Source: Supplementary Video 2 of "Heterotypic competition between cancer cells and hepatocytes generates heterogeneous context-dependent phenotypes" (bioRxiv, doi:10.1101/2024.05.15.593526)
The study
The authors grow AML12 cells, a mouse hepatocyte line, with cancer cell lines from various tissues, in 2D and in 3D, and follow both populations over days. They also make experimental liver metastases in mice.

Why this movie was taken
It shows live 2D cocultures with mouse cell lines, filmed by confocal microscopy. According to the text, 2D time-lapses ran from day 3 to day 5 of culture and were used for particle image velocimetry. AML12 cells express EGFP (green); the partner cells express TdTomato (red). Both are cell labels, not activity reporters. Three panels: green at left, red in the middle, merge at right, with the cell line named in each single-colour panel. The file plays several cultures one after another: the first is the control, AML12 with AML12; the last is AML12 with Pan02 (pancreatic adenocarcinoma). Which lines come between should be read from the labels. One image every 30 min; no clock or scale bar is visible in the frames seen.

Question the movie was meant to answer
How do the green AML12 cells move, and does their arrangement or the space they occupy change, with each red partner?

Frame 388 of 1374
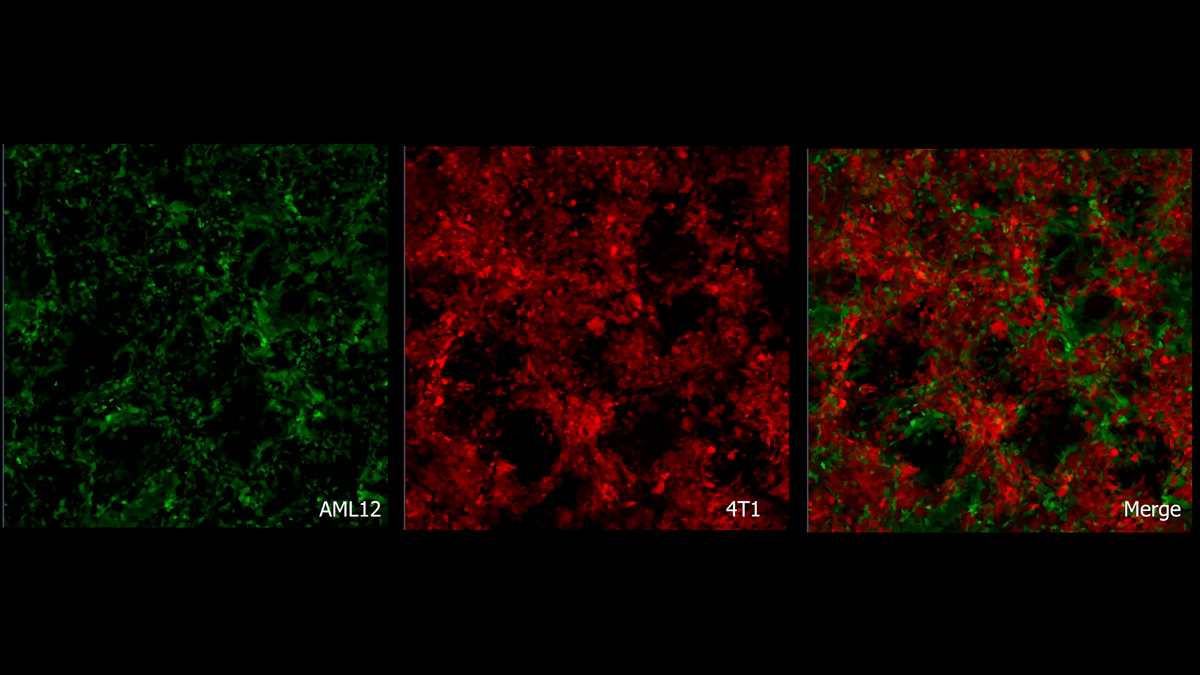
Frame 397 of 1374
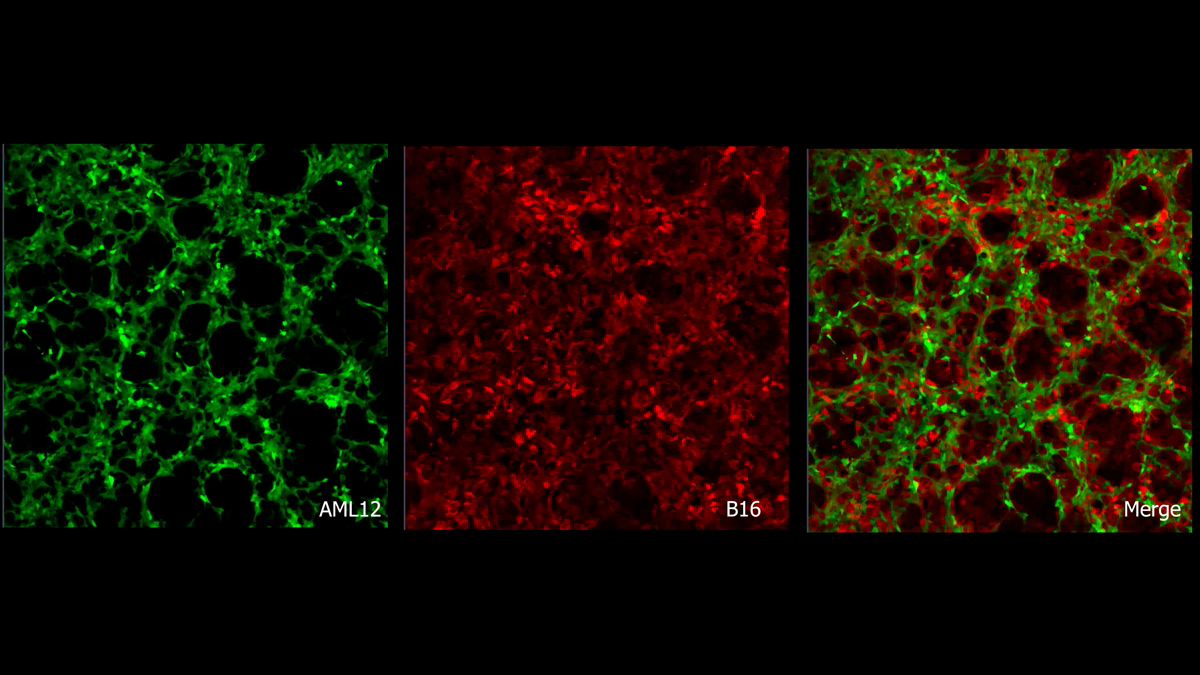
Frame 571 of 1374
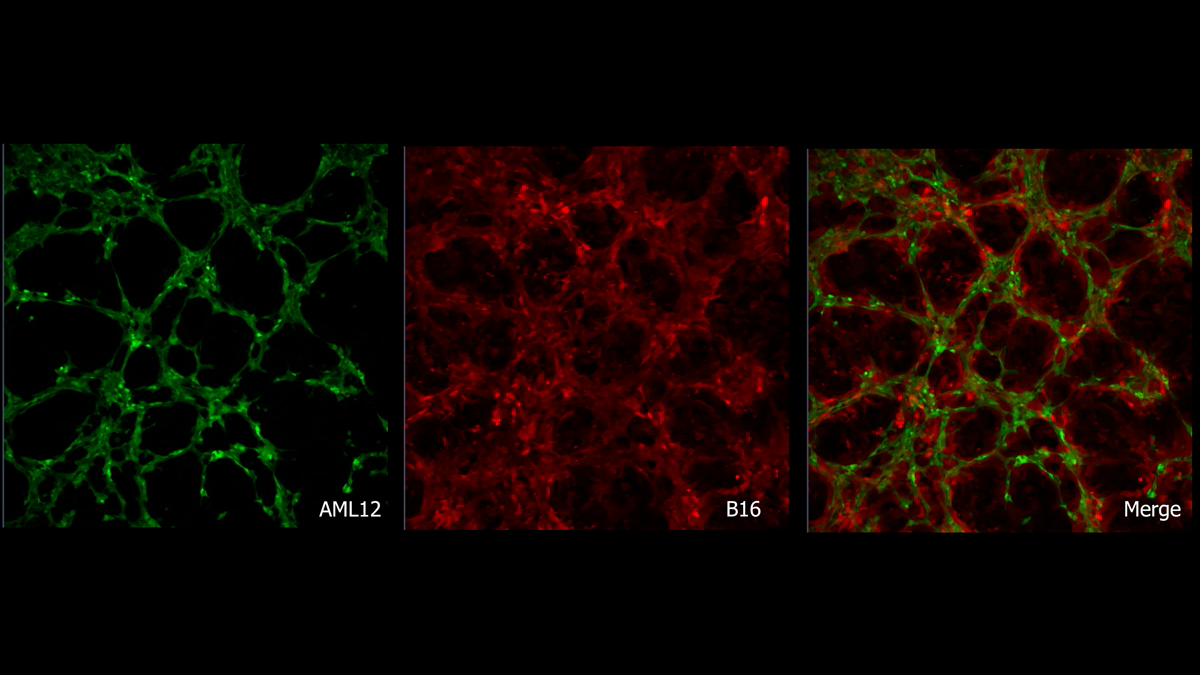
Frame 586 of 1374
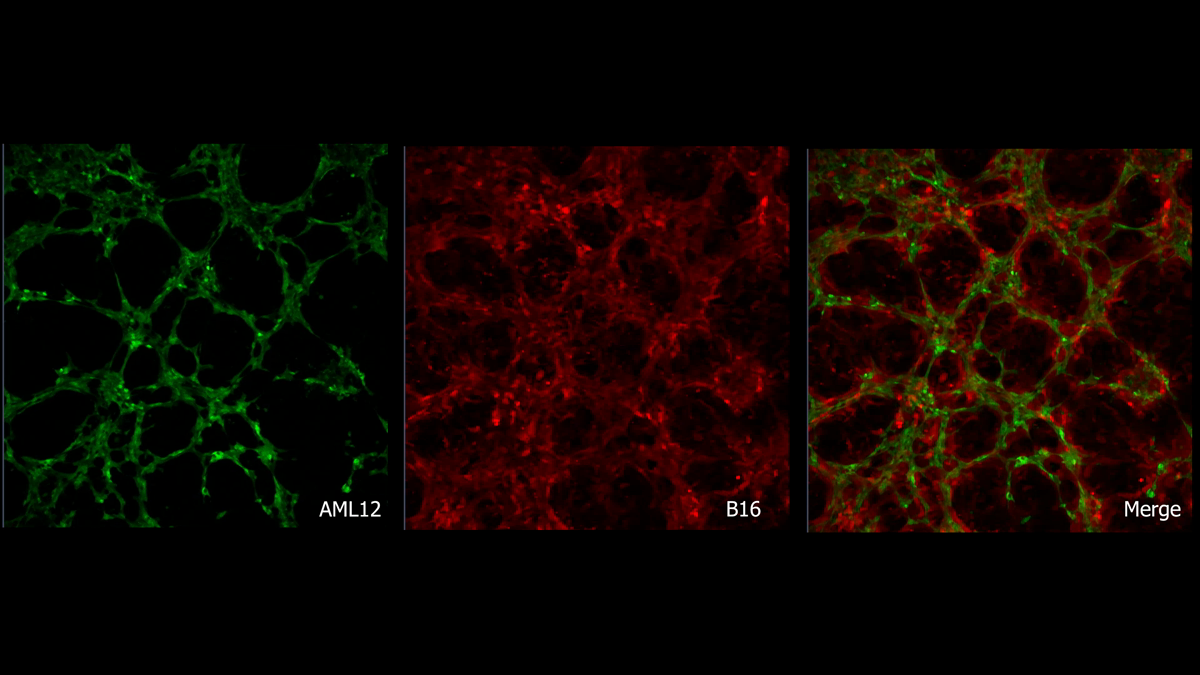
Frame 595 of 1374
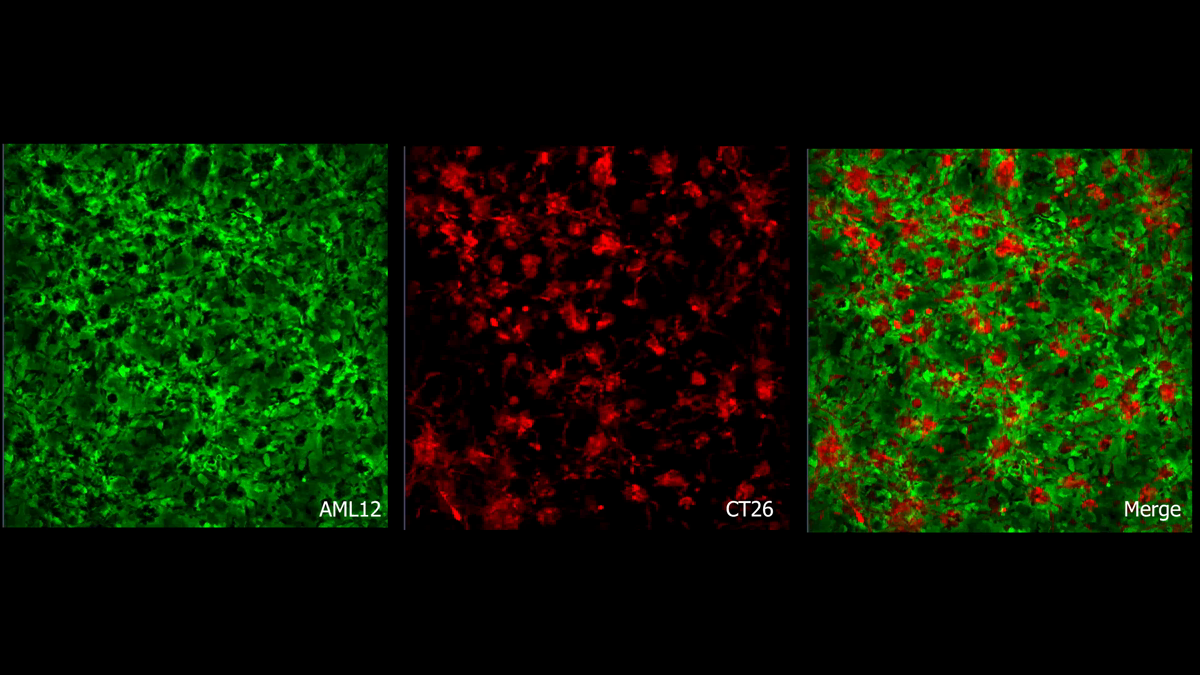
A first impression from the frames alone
A hepatocyte sheet behaves like a dewetting, foam-like network with B16 partners. Seen: many small pockets become fewer, larger, rounder ones; cords straighten and thin between concave nodes, some links part, and most change is over early, by about frame 471. AML12 cells travel about ten times as far as in the control. Established: contractile cells on yielding or weakly adhesive surroundings can draw into networks. Inference: B16 cells may weaken hepatocyte–substrate attachment, provide a movable underlayer, or raise AML12 contractility. Such a network is unexpected for hepatocytes and absent with the other partners shown, but much of it predates the first frame and only one field is shown.

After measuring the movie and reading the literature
Liver cells gather into nets among melanoma cells
In the one filmed culture with B16 melanoma cells, a broken layer of mouse liver cells draws up into a net whose holes merge and widen, and both cell types flow together into the cords; the source paper already shows the net and maps its inward flow, and the cause is untested.

What is missing comes first: nobody measured force, adhesion, recoil or live height in this net, and the movie shows one B16 field. The cause is therefore open.

Hepatocytes normally keep a sheet, and in the control AML12 cells barely move. With B16 melanoma they form a net, in 1 of 7 mouse cultures. Holes become fewer and larger, and most change comes in the first 18 h or so. Green area falls from 0.44 to 0.32 by frame 469 and 0.29 at the end; split pockets fall from 134 to 74. Three of the first reader's details fail: no steady rounding, no fall in mean cord width, and movement five times the control, seven at first, not ten.

In a foam, small cells shrink and large ones grow. Here only tiny gaps close, larger pockets are lost by merging, and growth does not rise consistently with size. That favours holes opening in a retracting layer, though splitting pockets is noisy.

The first reader did not examine the red motion. B16 and AML12 flows correlate in 15 of 15 intervals, mean 0.75, against 0.27-0.51 in the other six cultures and -0.04 for a mismatch control. Red converges on cords in 13 of 15 intervals. Against a simple reading, red also spreads out of green-free areas with 4T1, CT26 and Panc1, and the red cord-to-pocket brightness rises in several cultures, so I no longer use brightness as evidence. Pushing by cancer cells would also give outward flow; it is not excluded.

The paper already shows the net (Fig 1A) and maps convergence in this same culture, naming B16 and Panc1 as strongest compactors and reading this as compression. Its single day-5 section shows a hepatocyte clump raised off the glass over B16 material, which suits a movable underlayer. Medium and transwell tests make a soluble cause of AML12 loss unlikely. ROCK inhibition did not save AML12 cells, but loss was near total in both arms and net shape was not scored.

The net is not B16's alone. Panc1 forms one in stills and a weaker, differently moving form in its movie; Renca and late EO771 are pocketed. Day-1 gaps probably template holes but fill in with CT26 and Pan02. Hepatic cords over fibroblasts are known.

Verdict: real, mostly in the source figures; hole merging and joint flow are small additions. Deciding tests: cord cuts, early ROCK inhibition scored on network shape, and live z-stacks.

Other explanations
1. Cancer cells push: growth in pockets compresses AML12 (authors' reading). About 30%. For: red diverges in pockets in 15 of 15 intervals, cords lie between pockets. Against: red also converges on cords (13 of 15), unlike control and MC38 (means 0.03 and -0.00). The brightness fall in pockets is not good evidence, since several cultures show a rising ratio and flat cells dim a projection.
2. B16 contracts or aggregates and drags AML12. About 15%. For: B16 forms thick ridges at day 12 when AML12 is nearly gone (Fig 1A); joint flow. The movie cannot say who pulls.
3. AML12 death alone opens the holes. About 5%. For: AML12 death is raised with B16 at day 3; green total falls 37.6 to 15.3, more than area. Against: coherent convergent flow. Death probably contributes; relative to control at about 30 h, green total is 0.74 and area 0.72, and bleaching differs between cultures, so loss and compaction cannot be separated.
4. Foam coarsening: little support.
5. Seeding gaps: day-1 meshes occur with B16, Pan02, CT26, LLC and human lines (Fig 1A, S1A, S2); they fill in with CT26, Pan02 and MDA-231, so gaps may template the net but are not sufficient.
6. Bleaching, drift, splice: bleaching is real, measures are normalised, flow is median-subtracted, no splice.

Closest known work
Nearest: PMC3724772 (opened in passages): HepaRG hepatic cells on fibroblasts become 3D and cord-like within three days, and fibroblast contraction makes multilayered sheets. Same: hepatic cords over a second cell layer. Differs: feeder seeded first, cords attributed to limited space, contraction seen on sheet release, no cancer cells. Left as new: live hole merging and joint flow with B16.
PMC11068562 (opened in passages): cancer cells compact liver progenitors in mixed organoids. Same: compaction. Differs: 3D, no net.
PMC8678614 (opened in passages): MDA-MB-231 and MCF-7 under Matrigel stratify and invasive cells aggregate by collective pulling. Same: layering, pulling. Differs: needs Matrigel.
PMC11378474 (not opened): review on wetting and dewetting epithelia. Active dewetting of cell layers is a lead from memory; searches returned no primary paper.

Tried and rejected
Integer PIV: too coarse for the control, replaced by subpixel flow with a synthetic control. Integrated green to separate loss from compaction: inconclusive; last values for AML12, LLC and MC38 there are blank frames and unused. Foam signature: not found. General rounding and thinning: not found. Red brightness as evidence for pulling: withdrawn, not specific. Red divergence in pockets as a B16-only sign: rejected, 4T1 and CT26 share it, and Panc1 too (+2.1, +1.5%). Panc1 as full replica: in the movie green area does not fall (0.52 to 0.58), green does not converge in the first half (+0.04%) and only weakly later (-0.30%), flow correlation is 0.38-0.39.

